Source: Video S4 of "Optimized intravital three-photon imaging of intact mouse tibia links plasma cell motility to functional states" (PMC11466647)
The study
The authors set up three-photon microscopy with a high pulse-energy 1650 nm laser of adjustable repetition rate, to film bone marrow in living, anaesthetised adult mice through the intact cortical bone of the tibia.

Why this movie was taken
It is part of testing laser repetition rates for fast imaging; this one uses 4 MHz. The mouse is a Prx1:tdRFP fate-mapping reporter. Magenta is tdRFP, expressed by mesenchymal stromal cells and their progeny. Green is third harmonic generation (THG), a label-free signal from optical heterogeneities such as lipid membranes; erythrocytes are known to give it. White is where both channels are bright. A title card ("In vivo blood flow imaging") comes first. Then a single optical plane, 400 × 400 µm, about 120 µm deep, is shown every second for 3 min, followed by a smaller field (about 200 µm wide by the scale bar) every 0.5 s for 40 s, with its own clock. Scale bar 50 µm.

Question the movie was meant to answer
At these frame rates, what movement, if any, can be seen in the marrow and its vessels, where, and how fast?

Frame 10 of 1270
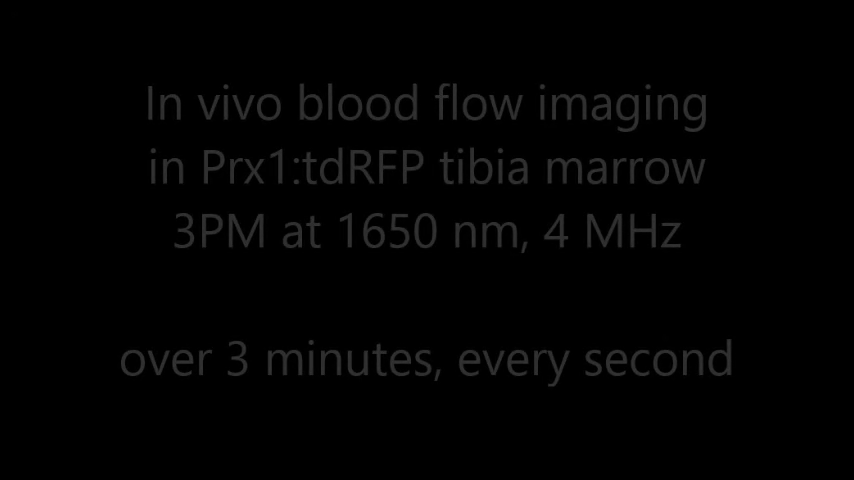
The tissue to be filmed is living marrow in the mouse tibia, about 120 µm deep, beneath cortical bone left intact so that the marrow's blood supply should keep running. Marrow is a soft, densely packed blood-forming tissue. Arterioles feed a network of wide, thin-walled sinusoids, where blood slows and new blood cells enter the circulation. Around these vessels, mesenchymal stromal cells form a largely stationary scaffold that supports haematopoietic cells. The Prx1 fate map marks this limb-derived stromal lineage with tdRFP, including progeny such as bone-lining and perivascular cells. THG needs no label and should show erythrocytes, but also other lipid-rich or optically uneven structures, so the signal alone will not prove that something is blood; movement along a vessel will help.

One image per second sets what can be read. In other work, sinusoidal erythrocytes commonly move at around a hundred micrometres per second or more, so they would probably appear as a changing pattern inside a lumen rather than as trackable cells. Cells crawling at a few micrometres per minute would barely shift in 3 minutes.

The marrow's present state is still unknown: this frame holds only the title card, so neither stroma, vessels nor flow can be judged yet.

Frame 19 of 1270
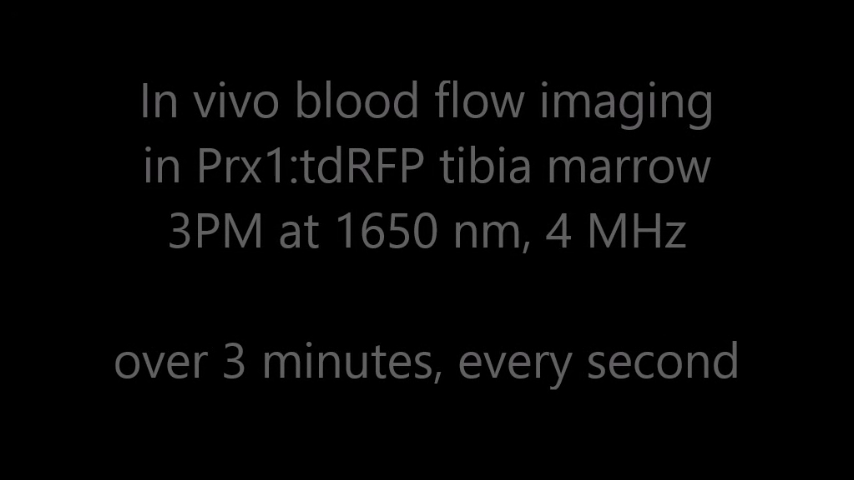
The marrow has not come into view yet: the title card is still showing, so these frames give no evidence about stroma, vessels or flow, and the earlier expectations stand untested.

When tissue appears, the most useful comparison will be between the two signals. The tdRFP-positive stromal cells should hold their places from one second to the next and so act as an internal reference. If THG texture changes inside a bounded channel while neighbouring stroma stays put, the likely cause is erythrocytes passing through a lumen. If stroma and THG shift together, the whole tissue is moving, for example with the animal's breathing. THG that stays fixed would more likely come from stationary cells, lipid or matrix, although stalled blood could look the same.

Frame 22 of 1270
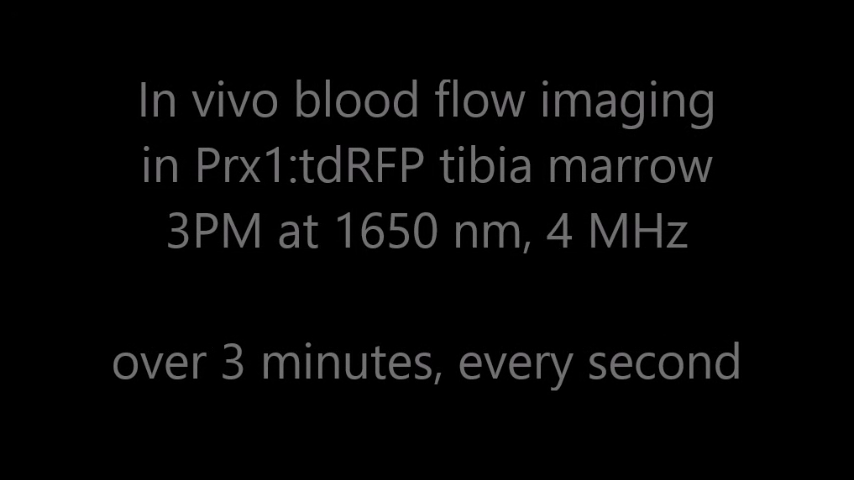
The marrow is still out of view: only the title card is on screen, so this interval adds no evidence about stroma, vessels or blood flow. The slight brightening of the lettering is a fade-in and has no biological meaning.

One limit on the coming answer can be set now. A mouse erythrocyte is about 6 µm across, so between images taken a second apart a cell can be followed with confidence only if it moves less than roughly the spacing to its neighbours, probably some 5 to 10 µm per second in packed blood. Faster blood should still betray itself as THG texture that is redrawn in every image within fixed vessel borders, which would show that flow exists without giving its speed. The later half-second series would only double that limit, so sparse or slow cells are the likeliest to yield a real velocity.

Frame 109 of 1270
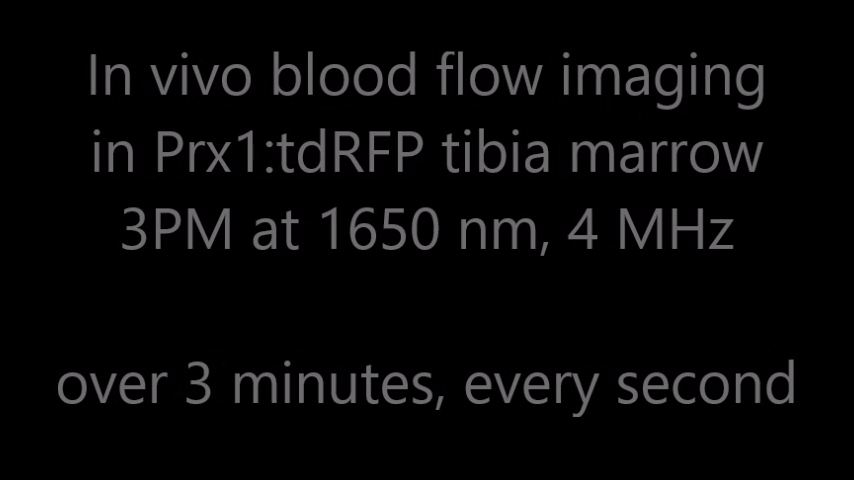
The marrow has still not been shown: the title card persists and is now fading out, so this interval says nothing about stroma, vessels or blood flow, and no earlier expectation has been tested.

One caution applies to the tissue about to appear. A single optical plane cuts a branching vessel network, so blood crossing the plane steeply would make THG texture flicker in place, while blood running within it could show a direction. A vessel that looks still might therefore be stalled, or might simply carry plasma with few erythrocytes at that moment. Marrow sinusoids are also known from other work to vary in flow from one branch to the next, so one segment should not be taken to represent the whole network. Three minutes should be long enough to tell a brief pause from lasting stasis.

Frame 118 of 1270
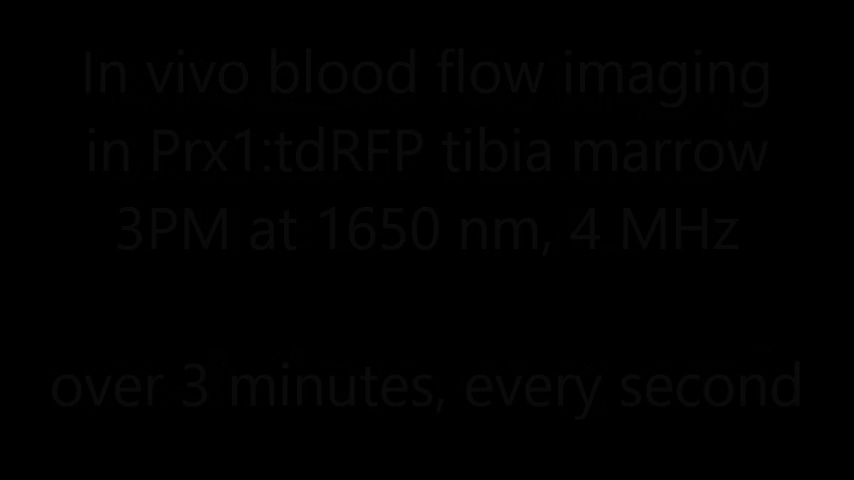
The marrow is still not in view: the title card has faded almost to black without any tissue appearing beneath it, so stroma, vessels and blood flow remain unobserved and every earlier expectation is still untested. The darkness belongs to the title transition and does not mean that THG or tdRFP signal is absent from the marrow.

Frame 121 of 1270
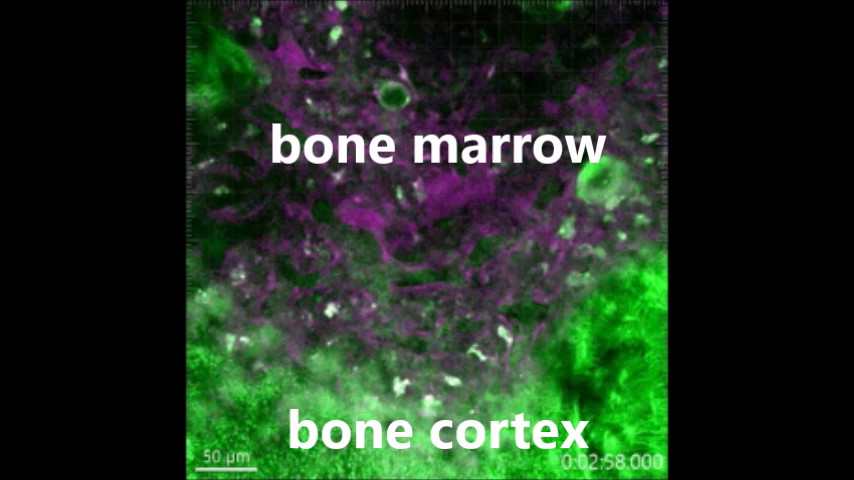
The marrow is now in view where it meets the inner face of the cortex, so this plane includes the endosteal border as well as deep marrow. Cortical bone gives strong, streaked THG, probably from its matrix and the canaliculi of osteocytes. Beside it, tdRFP-positive stroma forms a mesh of fine strands and broader patches, the scaffold expected of the Prx1 lineage.

Rounded and elongated spaces with weak THG lie within this mesh, some edged by tdRFP strands. They are the best candidates for sinusoids or other vessels, though one still image cannot show blood in them. Two THG-rimmed bodies, roughly 25 and 40 µm across, are probably adipocytes, whose lipid surfaces generate THG; a vessel cut crosswise is the alternative. Small compact cells bright in both channels may be autofluorescent macrophages or granulocytes.

The clock already reads 2:58, so this seems to be a labelled still from late in the series, and flow remains untested.

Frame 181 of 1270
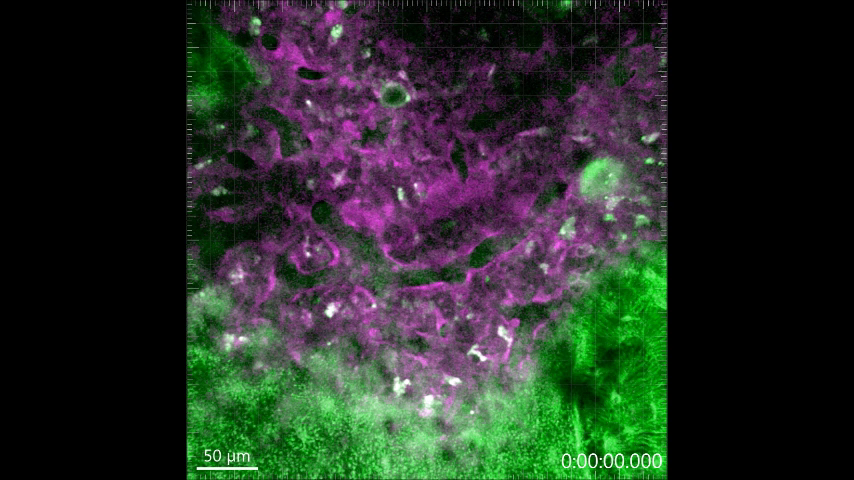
The series now starts at 0:00, and the marrow's vessels can be recognised. A curved channel about 15–20 µm wide and some 200 µm long runs roughly parallel to the endosteum, edged by thin tdRFP-positive walls. These are probably perivascular stromal cells wrapping a sinusoid, since the Prx1 lineage mainly marks stroma rather than endothelium. Its lumen holds weak, mottled THG, as passing erythrocytes blurred during the scan might give, but one time point cannot show flow.

The 2:58 still lies almost three minutes later, so the pair tests stability. The compact bright cells beside the cortex and the main channel keep their places, so neither the stroma nor these cells shifted appreciably. The larger THG body is filled here but ring-like at 2:58, which fits a sphere, probably an adipocyte, cut at a slightly different depth after a small focal drift. The weaker tdRFP at 2:58 could reflect that drift, bleaching or display, so it need not mean stromal change.

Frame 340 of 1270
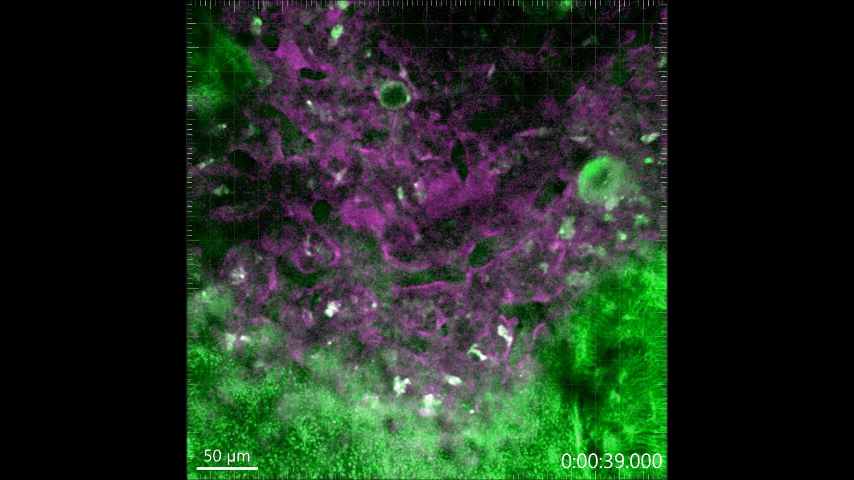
The marrow's blood is probably already moving, while the architecture around it holds steady over these 39 s. THG inside the curved channel and its junction with side branches varies from image to image about four to five times as much as in equally bright marrow outside the vessels, and more still in a small lumen nearer the cortex. The tdRFP-positive walls and the compact bright cells near the endosteum stay put, so tissue motion is an unlikely cause. Renewal of erythrocytes within the lumens fits best, yet no cell can be followed and neither speed nor direction shows, partly because neighbouring images appear to be blended.

The plane itself probably also moves slightly in depth. The larger THG body turns from a filled disc towards a shell, mostly within the first 15 s, while the interior of the smaller one darkens a little, as expected if lipid-rich spheres, probably adipocytes, are being cut nearer their middles. A THG-bearing strip beside the bright endosteal cells becomes clearer, probably another vessel; dilation is not shown.

tdRFP dims by about a fifth while THG stays nearly constant, which argues against a general loss of laser power. Bleaching probably contributes most; loss of stromal cells is unlikely this quickly.

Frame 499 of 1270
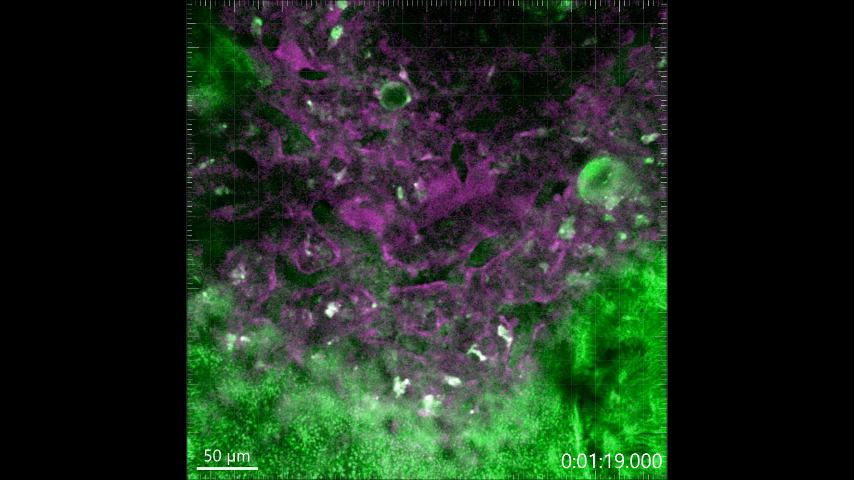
Erythrocyte supply to several marrow vessels begins to fluctuate visibly, while the stroma and the compact bright cells stay in place for another 40 s. The lumen beside the cortex, next to the bright endosteal cells, loses up to about 40% of its usual THG in places around 0:52–0:58 and regains it. The segment of the curved channel along the straight tdRFP wall then turns patchy and dark from about 1:15, falling to roughly half its usual THG by 1:19, although that wall does not move. The neighbouring lens-shaped lumen and the solid marrow between keep their brightness, so passing erythrocyte-poor blood explains these local losses better than a change of depth.

No cell can be followed from image to image, so this shows changing blood content without giving a velocity.

The cells near the endosteum hold both position and outline to within 1 µm, so any crawling is slower than about 1 µm per minute, as expected of resident macrophages, though their identity is still a guess.

The two probable adipocytes change little, so the depth drift seems to have slowed.

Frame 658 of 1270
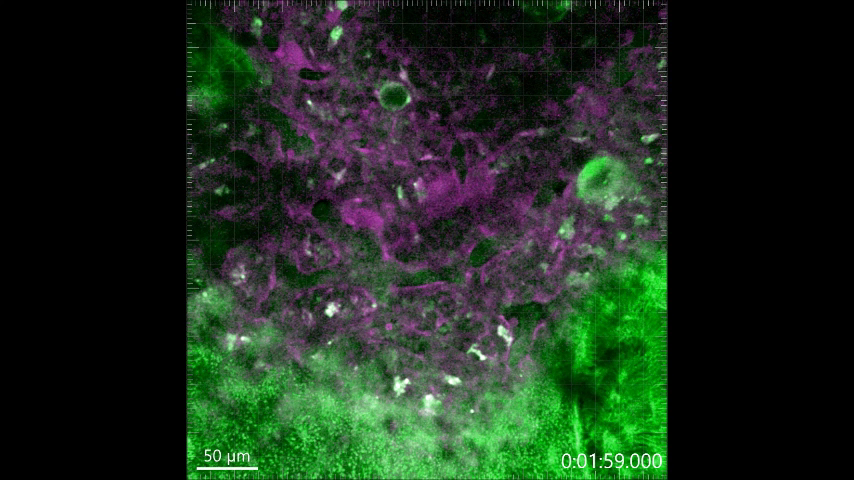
The curved channel refills with erythrocytes almost at once: its segment along the straight tdRFP wall, patchy and dark at 1:19, regains an even THG band by about 1:21 while the wall holds still. So quick a reversal favours a varying supply of erythrocytes over steady depth drift.

Other vessels behave alike but out of step. A small lumen between this channel and the cortex loses erythrocyte signal at about 1:25–1:27 and repeatedly between 1:38 and 1:49, and part of the lumen beside the bright endosteal cells does so several times between 1:23 and 1:59. Solid marrow nearby stays constant within a few per cent. Each branch therefore seems to receive its own uneven stream, as expected where cells and plasma divide unequally at junctions. No cell can be followed and no direction shows.

The slit-like lumen above the tdRFP-rich patch narrows slightly without any such flicker, which may reflect small tissue settling; the two probable adipocytes hardly change.

The compact bright cells remain in place, now for about two minutes, which strengthens the case that they are resident or fixed rather than carried by blood.

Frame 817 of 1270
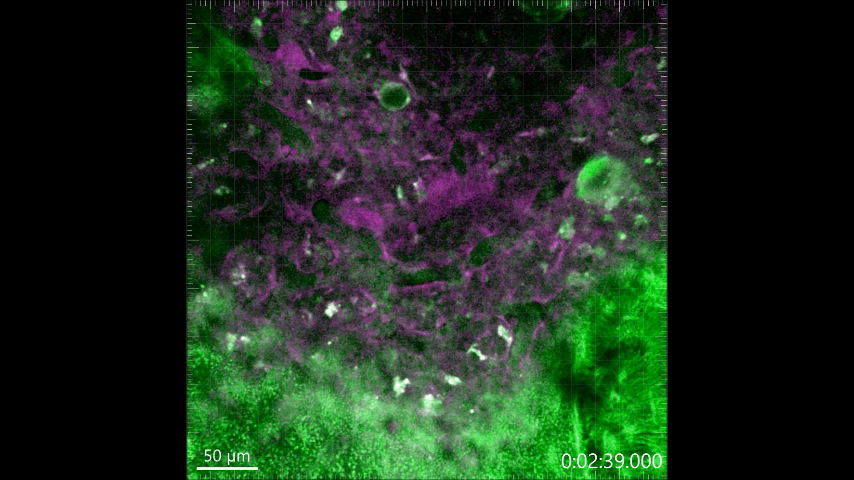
The marrow's vessels stay open and in place over these 40 s while their erythrocyte content keeps rising and falling. Beside the straight tdRFP wall, the curved channel carries even THG for most of the interval but darkens briefly at about 2:19, 2:28 and 2:34–2:35, recovering within a second or two each time. The small lumen nearer the cortex loses signal around 2:04 and 2:16 and again for most of 2:31–2:40, and part of the lumen beside the bright endosteal cells does so until about 2:08. Solid marrow between them keeps nearly constant THG, and the vessels do not change together, so uneven blood supply explains these losses better than tissue settling through the plane.

The oblique lumen deeper in the marrow keeps a fluctuating but never empty THG band, so its stream is more continuous or is only partly in the plane. The slit above the tdRFP-rich patch shortens slightly, which slight tissue settling could explain.

No erythrocyte can be followed, so flow is evident but has neither speed nor direction. The probable adipocytes and compact endosteal cells hold position, so any crawling remains below detection.

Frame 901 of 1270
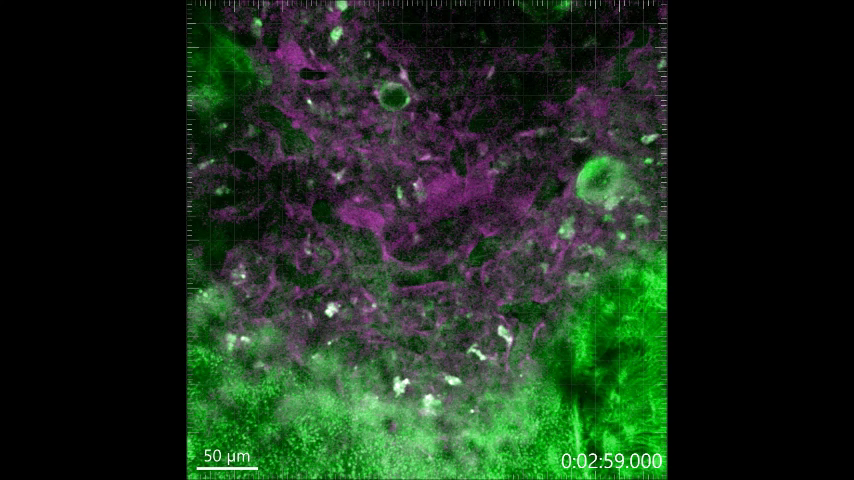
The marrow ends the three-minute series with its stroma and vessel layout essentially unchanged and its blood still being renewed. The small lumen between the curved channel and the cortex, poor in erythrocytes until about 2:40, refills by about 2:41, and part of the lumen beside the endosteal cells dips briefly near 2:57. The curved channel, its junction and the oblique lumen still fluctuate about three to five times as much as equally bright solid marrow. The tdRFP-positive walls keep the same sharpness and position throughout, so neither stromal remodelling nor a marked shift in depth is needed.

The oblique lumen and curved channel keep diffuse THG, whereas the round lumen beside the tdRFP-rich patch stays darker, although it too fluctuates. The lumens may differ in erythrocyte content, or in how they are cut. No cell can be followed within them, so one image per second still gives neither direction nor speed. tdRFP does not dim appreciably, so bleaching is at most slow now.

The compact endosteal cells hold position; small changes in outline need not mean crawling. The half-second series will be the better test of speed.

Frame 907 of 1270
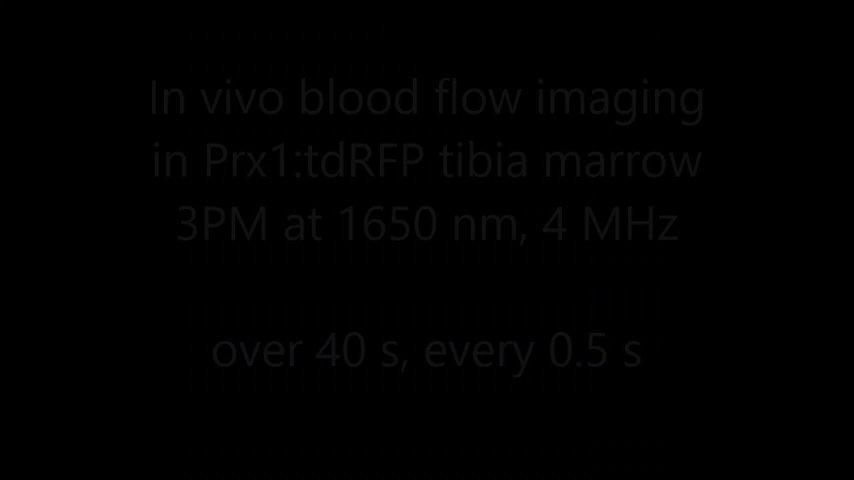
The marrow is out of view again: the one-per-second series has ended and a title card for the half-second series is fading in, so this interval shows nothing about stroma, vessels or flow. The first series leaves the marrow with a stable stromal scaffold and with open vessels whose erythrocyte content was renewed, and in places lost and regained within seconds, but with no blood speed or direction.

The next 40 s can test whether that renewal can be followed. If blood moves slowly enough, erythrocytes or the edges of plasma gaps should shift by a recognisable step each half second while the tdRFP-positive wall stays fixed. If it moves faster, the pattern should simply be replaced. Weak THG is also grainy from low photon counts, so a changing lumen will count as flow only if it varies more than equally dim stationary tissue, or if cell-sized shapes appear in it.

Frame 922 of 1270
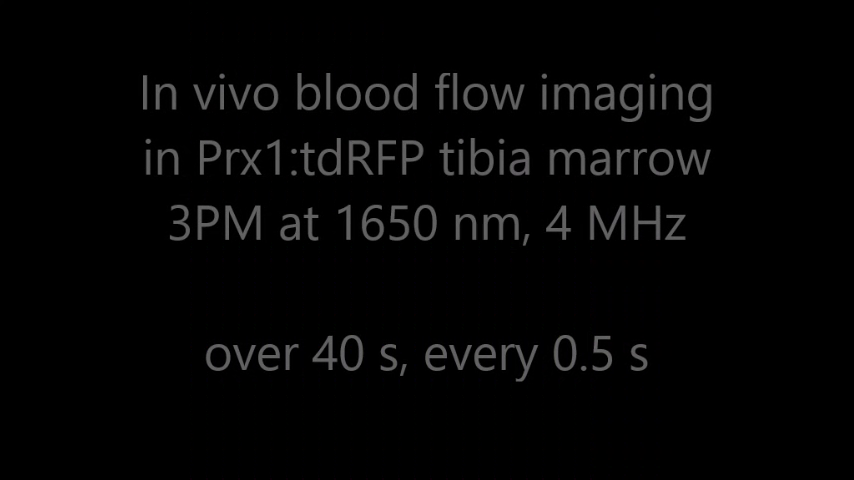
The marrow is still out of view while the title card for the half-second series brightens, so this interval adds nothing about stroma, vessels or blood flow. Blood speed and direction remain unmeasured.

The coming field is about half as wide, and it may not include the curved channel or the endosteal cells followed so far, so its vessels will have to be identified afresh from their tdRFP-bordered walls. Imaging every half second would let closely packed erythrocytes be followed up to perhaps 10–20 µm per second. Isolated cells, or gaps of plasma between trains of cells, could be followed faster than that. If sinusoidal blood here moves at the hundred or so micrometres per second reported in other work, a cell would travel some 50 µm between images, and the lumen would show renewal without a reliable speed.

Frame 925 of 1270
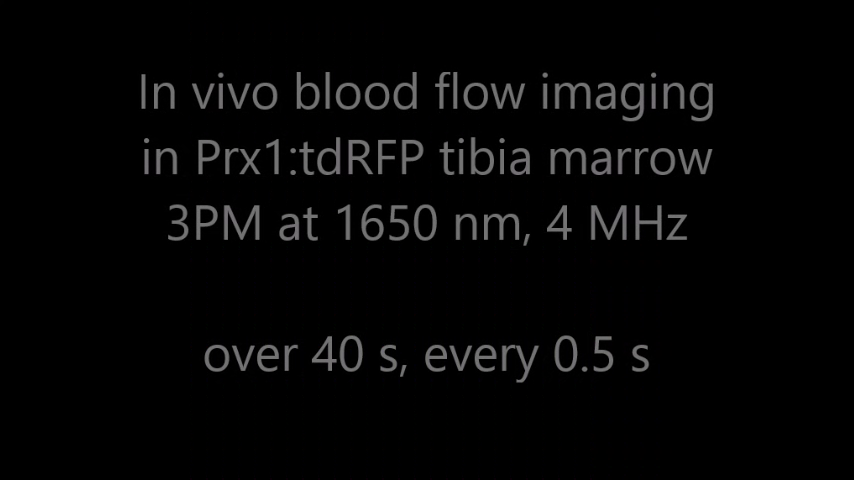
The marrow is still hidden behind the title card for the half-second series, so these few frames show nothing of the stroma, vessels or blood, and the question of flow stands where the first series left it.

One physiological limit on the coming 40 s is worth adding. An anaesthetised mouse's heart typically beats several times per second and it breathes about once or twice per second, so images every half second cannot follow either rhythm faithfully. Any pulsing of blood would be undersampled and could look like random or falsely slow variation within a lumen. Breathing should instead move the tdRFP-positive stroma and vessel contents together, which would separate it from flow. Slower changes, such as a vessel stalling and refilling over several seconds, should be captured properly.

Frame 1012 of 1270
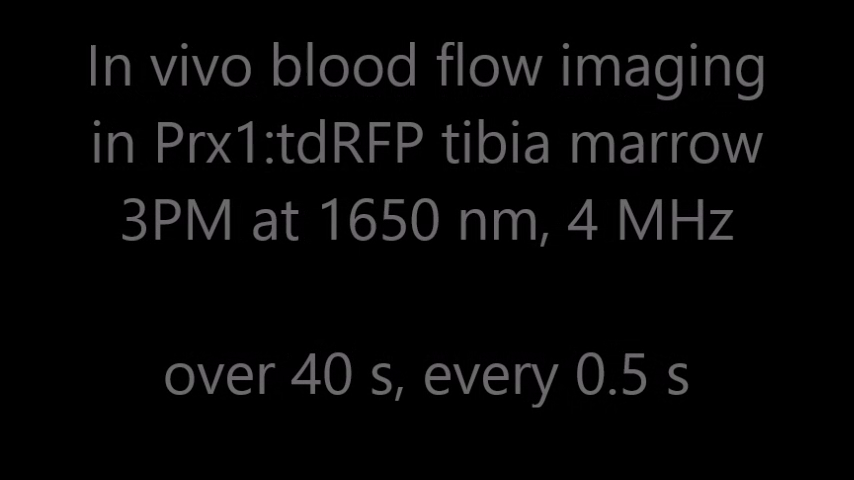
The marrow has still not returned: only the title card is on screen, now fading out, so this interval shows nothing of stroma, vessels or blood, and the speed and direction of flow remain unmeasured.

One more kind of movement is worth looking for when tissue appears. Leukocytes and haematopoietic progenitors roll along or stick to the walls of marrow sinusoids, and in other work rolling cells travel far more slowly than the erythrocytes passing beside them, often at tens of micrometres per second or less. Granulocytes also tend to give strong THG from their granules. A compact bright body advancing stepwise along a tdRFP-bordered wall would therefore more likely be a rolling white cell than an erythrocyte, and its speed should not be taken as the speed of the blood. A similar body staying put could be an adherent leukocyte or a resident perivascular cell.

